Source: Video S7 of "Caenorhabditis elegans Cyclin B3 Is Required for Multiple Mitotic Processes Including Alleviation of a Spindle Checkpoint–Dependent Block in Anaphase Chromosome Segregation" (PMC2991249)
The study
The authors deplete B-type cyclins, which activate the mitotic kinase Cdk1, from early Caenorhabditis elegans embryos by RNA interference and film cell division live, mainly to learn what cyclin B3 (CYB-3) does compared with the other B-type cyclins.

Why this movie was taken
It is the comparison in which CYB-1 and the two B2-like cyclins (CYB-2.1 and CYB-2.2) are depleted together with a single injected double-stranded RNA, made to cyb-1, which is highly similar to the other two. L4 larvae of strain OD57 were injected in the gonad and kept at 25°C overnight. The caption describes a one-cell embryo in its first mitosis. mCherry::histone H2B (red) marks chromosomes; GFP::alpha-tubulin (green) marks microtubules, including the spindle. Single panel, spinning disk confocal, 60x lens. The methods give 30 s between images and 1 µm z-sections for live imaging in general; no clock or scale bar is evident in the frames supplied.

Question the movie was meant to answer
How do the chromosomes and spindle behave during the first mitosis when CYB-1 and the B2-like cyclins are depleted?

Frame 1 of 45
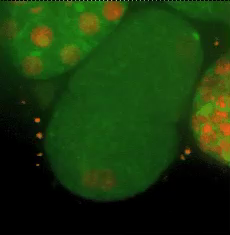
This is a one-cell *C. elegans* embryo, in which egg and sperm each contribute a haploid pronucleus and the sperm also brings the centrioles. Normally the pronuclei condense their chromosomes as they migrate together, and the centrosomes, carried with them, build a bipolar spindle. Cyclin B–Cdk1 drives mitotic entry, and cyclin destruction then allows exit. With CYB-1 and the B2-like cyclins depleted, CYB-3 is the main B-type cyclin expected to remain, so the movie asks how far condensation, alignment and segregation can go without the others.

The embryo is still before mitosis. Its pronuclei lie far apart near opposite ends, with diffuse, weak H2B rather than distinct chromosomes, and tubulin is spread through the cytoplasm with no spindle. Shallow indentations on both flanks suggest pseudocleavage, the transient actomyosin constriction of this stage. A compact tubulin focus lies between the fainter pronucleus and the cortex, probably the sperm centrosomes, which would make that end posterior; a meiotic remnant or polar body would reverse this assignment. The opposite pronucleus looks two-lobed, perhaps two adjoining nuclei left by faulty meiosis, though one frame cannot establish that. The neighbouring embryos are multicellular, so they are older and may have been less depleted.

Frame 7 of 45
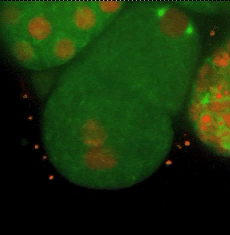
The sperm-derived centrosomes are separating and starting to mature, so this part of mitotic preparation proceeds despite the cyclin depletion. The single tubulin focus has resolved into two, which move apart along the sperm pronucleus to flank it and brighten, probably by recruiting pericentriolar material that nucleates more microtubules. This settles the earlier doubt: that end is posterior, and the focus was not a polar body.

The sperm pronucleus swells and gains H2B, as expected of nuclear import and chromatin decondensation, and its chromatin is still smooth. The maternal chromatin lies in at least two bodies, with a third lobe visible midway, which strengthens the case for faulty meiosis. These nuclei have moved inward from the anterior cortex, but remain far from the sperm pronucleus. Patchier H2B in one may be early condensation, though focus could contribute.

The furrow on one flank deepens, consistent with pseudocleavage; cytokinesis is unlikely because no spindle has formed.

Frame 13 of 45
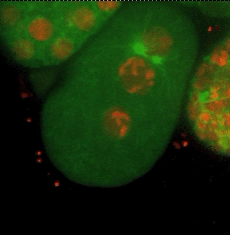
The embryo is now in prophase: its maternal chromosomes condense and its pronuclei come together, so neither step is blocked by this depletion. The maternal bodies separate into two round nuclei, each with its own thick H2B-labelled chromosomes. That makes two maternal nuclei fairly clear, probably from failed chromosome segregation or polar body extrusion in meiosis. Both nuclear outlines persist around diffuse H2B, suggesting the envelopes have not broken down.

The leading maternal nucleus drifts slowly, then covers most of the gap once long astral microtubules extend toward it, and ends against the centrosomes. In normal embryos, dynein on the nuclear envelope pulls the nucleus along these microtubules, and the acceleration fits that. The second nucleus follows behind. The sperm pronucleus leaves the posterior cortex, with its enlarging centrosomes now on its anterior side.

Sperm chromatin is only slightly patchy, so its condensation seems to lag, though focus may hide detail. The pseudocleavage furrow has relaxed without dividing the cell, confirming its identity.

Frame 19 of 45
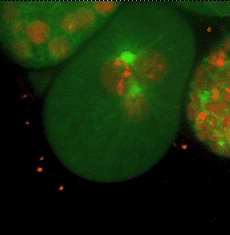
The embryo is in late prophase, and its nuclei and centrosomes are centring and rotating as one unit, so this step also survives the depletion. The second maternal nucleus closes its gap quickly, then slows once it abuts the first, which fits dynein-driven capture along astral microtubules. All three nuclei now cluster around the two centrosomes. The complex moves anteriorly, toward the cell centre, while the centrosomes separate further and their axis swings from nearly transverse toward the long axis. In normal embryos, cortical and cytoplasmic dynein pulling on astral microtubules drives these movements.

Sperm chromatin now resolves into discrete H2B clumps, so its condensation is delayed relative to the maternal chromatin rather than absent. In the leading maternal nucleus, chromosomes gather on the side facing the centrosomes, perhaps through microtubule forces or early local envelope opening, though a shift in focal plane could contribute. Rounded nuclei with diffuse H2B persist, and no spindle has formed, so wholesale envelope breakdown has probably not happened yet.

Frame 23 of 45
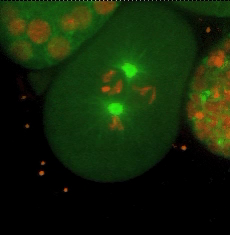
The embryo has entered prometaphase: all three nuclei become permeable, so CYB-3, perhaps with residual targeted cyclins, supports mitotic entry this far. Nucleoplasmic H2B persists, fades first from the second maternal nucleus, then disappears from the other two, while chromosomes stay distinct and neighbouring embryos' nuclei keep their haze. Bleaching therefore explains it poorly. This shows loss of the permeability barrier, though membrane and lamina could remain. The late H2B loss, and the leading maternal chromosomes spreading out again beforehand, argue against the earlier suggestion of local envelope opening.

The sperm chromatin has largely caught up, forming long rods still thinner than the leading maternal chromosomes. The centrosomes move apart, brighten and reach the cell centre with their axis along the long axis, completing rotation. The leading maternal and sperm chromosomes lie on opposite sides of that axis, but the second maternal set sits outside the anterior pole, probably making its bipolar attachment harder. No metaphase plate or dense spindle has formed.

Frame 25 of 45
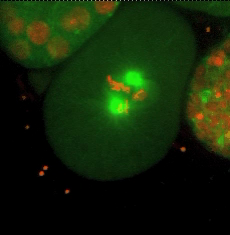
The embryo is assembling its first spindle, and spindle microtubules are gathering chromosomes that began in three separate nuclei. The leading maternal set collapses from scattered chromosomes into one clump, then stretches into a bar across the spindle axis near mid-spindle, like a partial metaphase plate. The sperm set compacts, moves inward and forms a ring-like cluster close to that bar, though the two remain distinct. CYB-3, with any residual targeted cyclins, therefore seems enough for capturing these two sets and bringing them near the equator; whether their chromosomes are bioriented is not shown.

The second maternal set moves from outside the anterior pole across the centrosome and now lies beside it, still level with the pole rather than on the equatorial side. It probably passes above or below the centrosome, captured by microtubules, so its starting position was less of a trap than I suggested, but this set has not congressed and its bipolar attachment remains unproven.

The centrosomes enlarge, brighten and move closer together, by about a quarter of their spacing, probably because the intact nuclei no longer hold them apart and kinetochore microtubules now draw them inward. No chromatids separate, so anaphase has not begun.

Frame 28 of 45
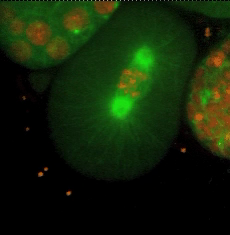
The embryo appears to enter anaphase: its spindle elongates and its chromosomes begin to part toward both poles, so exit from metaphase is not blocked by this depletion. The second maternal set first moves off the anterior centrosome toward the sperm set, and all the chromosomes then merge into a broad, uneven mass rather than a tight plate. That mass opens into two ragged groups, with H2B-labelled material still between them. These may be lagging or incompletely attached chromosomes, a plausible cost of starting from three nuclei, although late alignment or overlap in depth could look similar.

Pole separation changes little at first, then grows to about 1.7 times its starting length, mostly because the posterior centrosome moves outward. This fits the stronger posterior cortical dynein pulling known in normal embryos, and astral microtubules now reach farther into the cytoplasm. Remaining CYB-3, with any residual targeted cyclins, probably suffices for anaphase onset, but clean segregation is not yet shown.

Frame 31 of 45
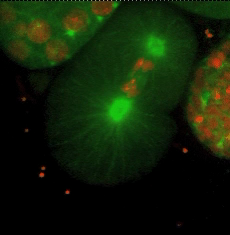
The embryo is now clearly in anaphase and starting cytokinesis, which confirms the earlier anaphase reading and shows that CYB-3, with any residual targeted cyclins, supports chromosome separation. The broad mass parts steadily into two H2B-labelled groups, with a faint microtubule midzone between them. Most of the intervening chromatin joins one group or the other, so much of it was probably late-resolving or overlapping rather than lost. The two groups carry about equal H2B in this image, which argues against gross missegregation without counting chromosomes. A thin H2B strand still lies between them, possibly a chromatin bridge, and both groups remain clumpy.

The spindle lengthens by nearly another half. It first shifts posteriorly as a whole, with the posterior pole travelling furthest; then the anterior pole moves back toward the anterior while the posterior pole stays nearly still. This fits cortical dynein pulling on the astral microtubules, with the stronger posterior pull known in normal embryos acting first.

A new indentation on one flank lies slightly anterior to the spindle's middle. Unlike pseudocleavage, it accompanies an anaphase spindle, so it is probably the cytokinetic furrow, driven by RhoA-activated actomyosin as in normal embryos.

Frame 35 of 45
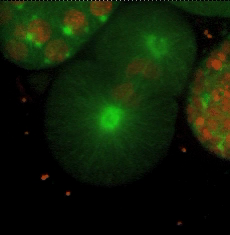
The embryo is in telophase and cytokinesis, so depletion of CYB-1 and the B2-like cyclins has not blocked mitotic exit. Both chromatin groups lose their bright H2B clumps and swell into smooth, rounded bodies, indicating decondensation and probably nuclear envelope re-formation. The H2B strand thins to a tail and is no longer visible, so it probably resolved, though a fine bridge could escape detection.

The group in the posterior daughter forms two adjoining nuclei and the other has a main nucleus with a fainter second lobe, whereas each daughter of the control embryo forms one. The parental sets perhaps never fully merged.

The flank indentation shifts toward the spindle middle and a second deepens opposite it, confirming cytokinesis. Midzone microtubules remain between the nuclei, and completed abscission is not shown.

The posterior centrosome, at the sperm end and in the smaller daughter, dims and opens into a broken ring, consistent with pericentriolar disassembly, while the anterior one stays compact in the larger daughter. The control posterior centrosome also opens first, so this anterior-posterior asymmetry is retained.

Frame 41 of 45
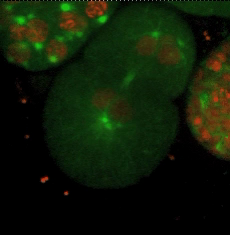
The embryo is completing mitotic exit, so the remaining CYB-3, with any residual targeted cyclins, supports a first division that separates chromatin into both daughters. Midzone microtubules gather from a loose array into a narrow bundle, then lose their visible reach to the nuclei, which probably reflects furrow compression into a midbody. Full membrane closure is not resolved, and no H2B strand is visible within the bundle.

The nuclei round up, swell and move apart as envelopes probably re-form and import resumes. The faint lobe in the larger daughter is now clearly a second nucleus; the smaller daughter has two, perhaps with a third lobe. In other work, parental chromosomes that stay apart through the first mitosis give paired nuclei in each daughter (PMC7544505). Separate envelopes probably formed here too around sets that never fully mixed, so multinucleation alone does not imply missegregation.

Pericentriolar material disperses, first in the smaller daughter, leaving paired tubulin foci, probably the separated centrioles building new centrosomes. The foci in the smaller, posterior daughter are much farther apart, which fits stronger posterior cortical pulling.

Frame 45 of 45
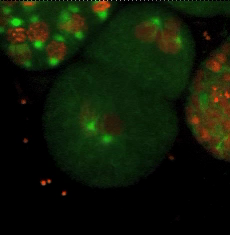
The embryo has finished its first mitosis, and both daughters are preparing for the next one. The midzone bundle fades until it is lost, while the larger daughter's rounded edge becomes clearer at the division plane. This fits midzone disassembly as cytokinesis finishes, though abscission is still unresolved.

In the larger daughter, the paired centrosomes move to about 2.5 times their former spacing and become compact asters, confirming that they are separating for a new cycle. Their nuclei shift away from the division plane. One is drawn into a tapering shape along microtubules from the nearer centrosome and dims, probably through microtubule forces plus drift out of focus; its chromosomes are not visibly condensed, so envelope breakdown is unlikely.

The smaller daughter's third nuclear lobe is now clearer, and H2B there rises slightly, consistent with import.

CYB-3, with any residual targeted cyclins, thus supports a complete chromosome cycle, although equal segregation is not shown. The extra maternal nucleus suggests an earlier meiotic fault.

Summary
In the one-cell embryo, cyclin B–Cdk1 drives mitotic entry while dynein and microtubules bring the parental chromosomes together; cyclin destruction permits exit. Times assume the general 30 s interval.

Before mitosis, centrosomes separate beside the sperm pronucleus (frames 1–7, 0–3 min). The maternal chromatin forms two nuclei, which condense and migrate to the centrosomes; sperm chromatin condenses later (frames 13–19, 6–9 min). All three nuclei become permeable by frame 23 (11 min). The spindle gathers three chromosome sets, incompletely aligned at frame 25 (12 min), into an uneven mass that opens at about frame 28 (13.5 min). The spindle shifts toward the sperm end as it elongates. Separation and furrowing are clear by frame 31 (15 min), and decondensation by frame 35 (17 min). By frame 45 (22 min), both daughters hold several nuclei and separated centrosomes.

Polarity is consistent throughout: the smaller daughter and the centrosome that opens first lie at the sperm end, the posterior.

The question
After this depletion, chromosomes condense, nuclei open, a bipolar spindle forms, and chromatin separates into two daughters (frames 13–35). CYB-3, perhaps with residual targeted cyclins, therefore suffices for mitotic entry, anaphase and exit. Anaphase starts about 2.5 min after nucleoplasmic H2B is lost, as in the paper's control embryo, so there is no arrest or clear delay.

Alignment is the clearest defect. Three sets remain separate at frame 25, and just before anaphase the chromatin still spans about 40% of the spindle length, against 11–17% for the control's tight plate. A thin strand persists at frame 31, yet the two groups then carry about equal H2B in the image. CYB-1 or the B2-like cyclins may promote alignment, but the extra maternal nucleus could also cause the defect. Embryos lacking only CYB-2.1 and CYB-2.2 divide with normal timing, whereas CYB-1 loss perturbs the cycle (PMC4319824), so CYB-1 is the likelier cause. Chromosome counts and depletion level are not shown, and this is one embryo.

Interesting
1. The maternal chromatin forms two nuclei (clear by frame 13); the control has one. Failed meiotic segregation or polar body extrusion could explain this, implying that these cyclins act in oocyte meiosis. I am confident of two nuclei but only moderately of the cause. Filming meiosis in utero and counting chromosomes and polar bodies would test it.

2. Sperm chromatin condenses after the leading maternal chromatin (frames 13–23), but the control shows the same order, and shortly before nuclear opening its sperm chromatin is about as patchy as here. The lag therefore probably reflects normal differences between the pronuclei rather than the depletion; a modest extra delay is not excluded. Timed full-depth imaging of several control and depleted embryos, aligned on nuclear opening, would test it.

3. Each daughter forms several nuclei (frames 35–45), while each control daughter has one. In normal embryos, a gap opens in the membranes between the pronuclei as chromosomes align, letting the parental sets merge; embryos that fail to do this make paired nuclei (PMC7544505). Poor alignment and an extra nucleus could both keep the sets apart here, or lagging chromosomes may form their own nuclei. Differently labelled maternal and paternal chromatin, filmed with envelope and kinetochore markers, would distinguish these.

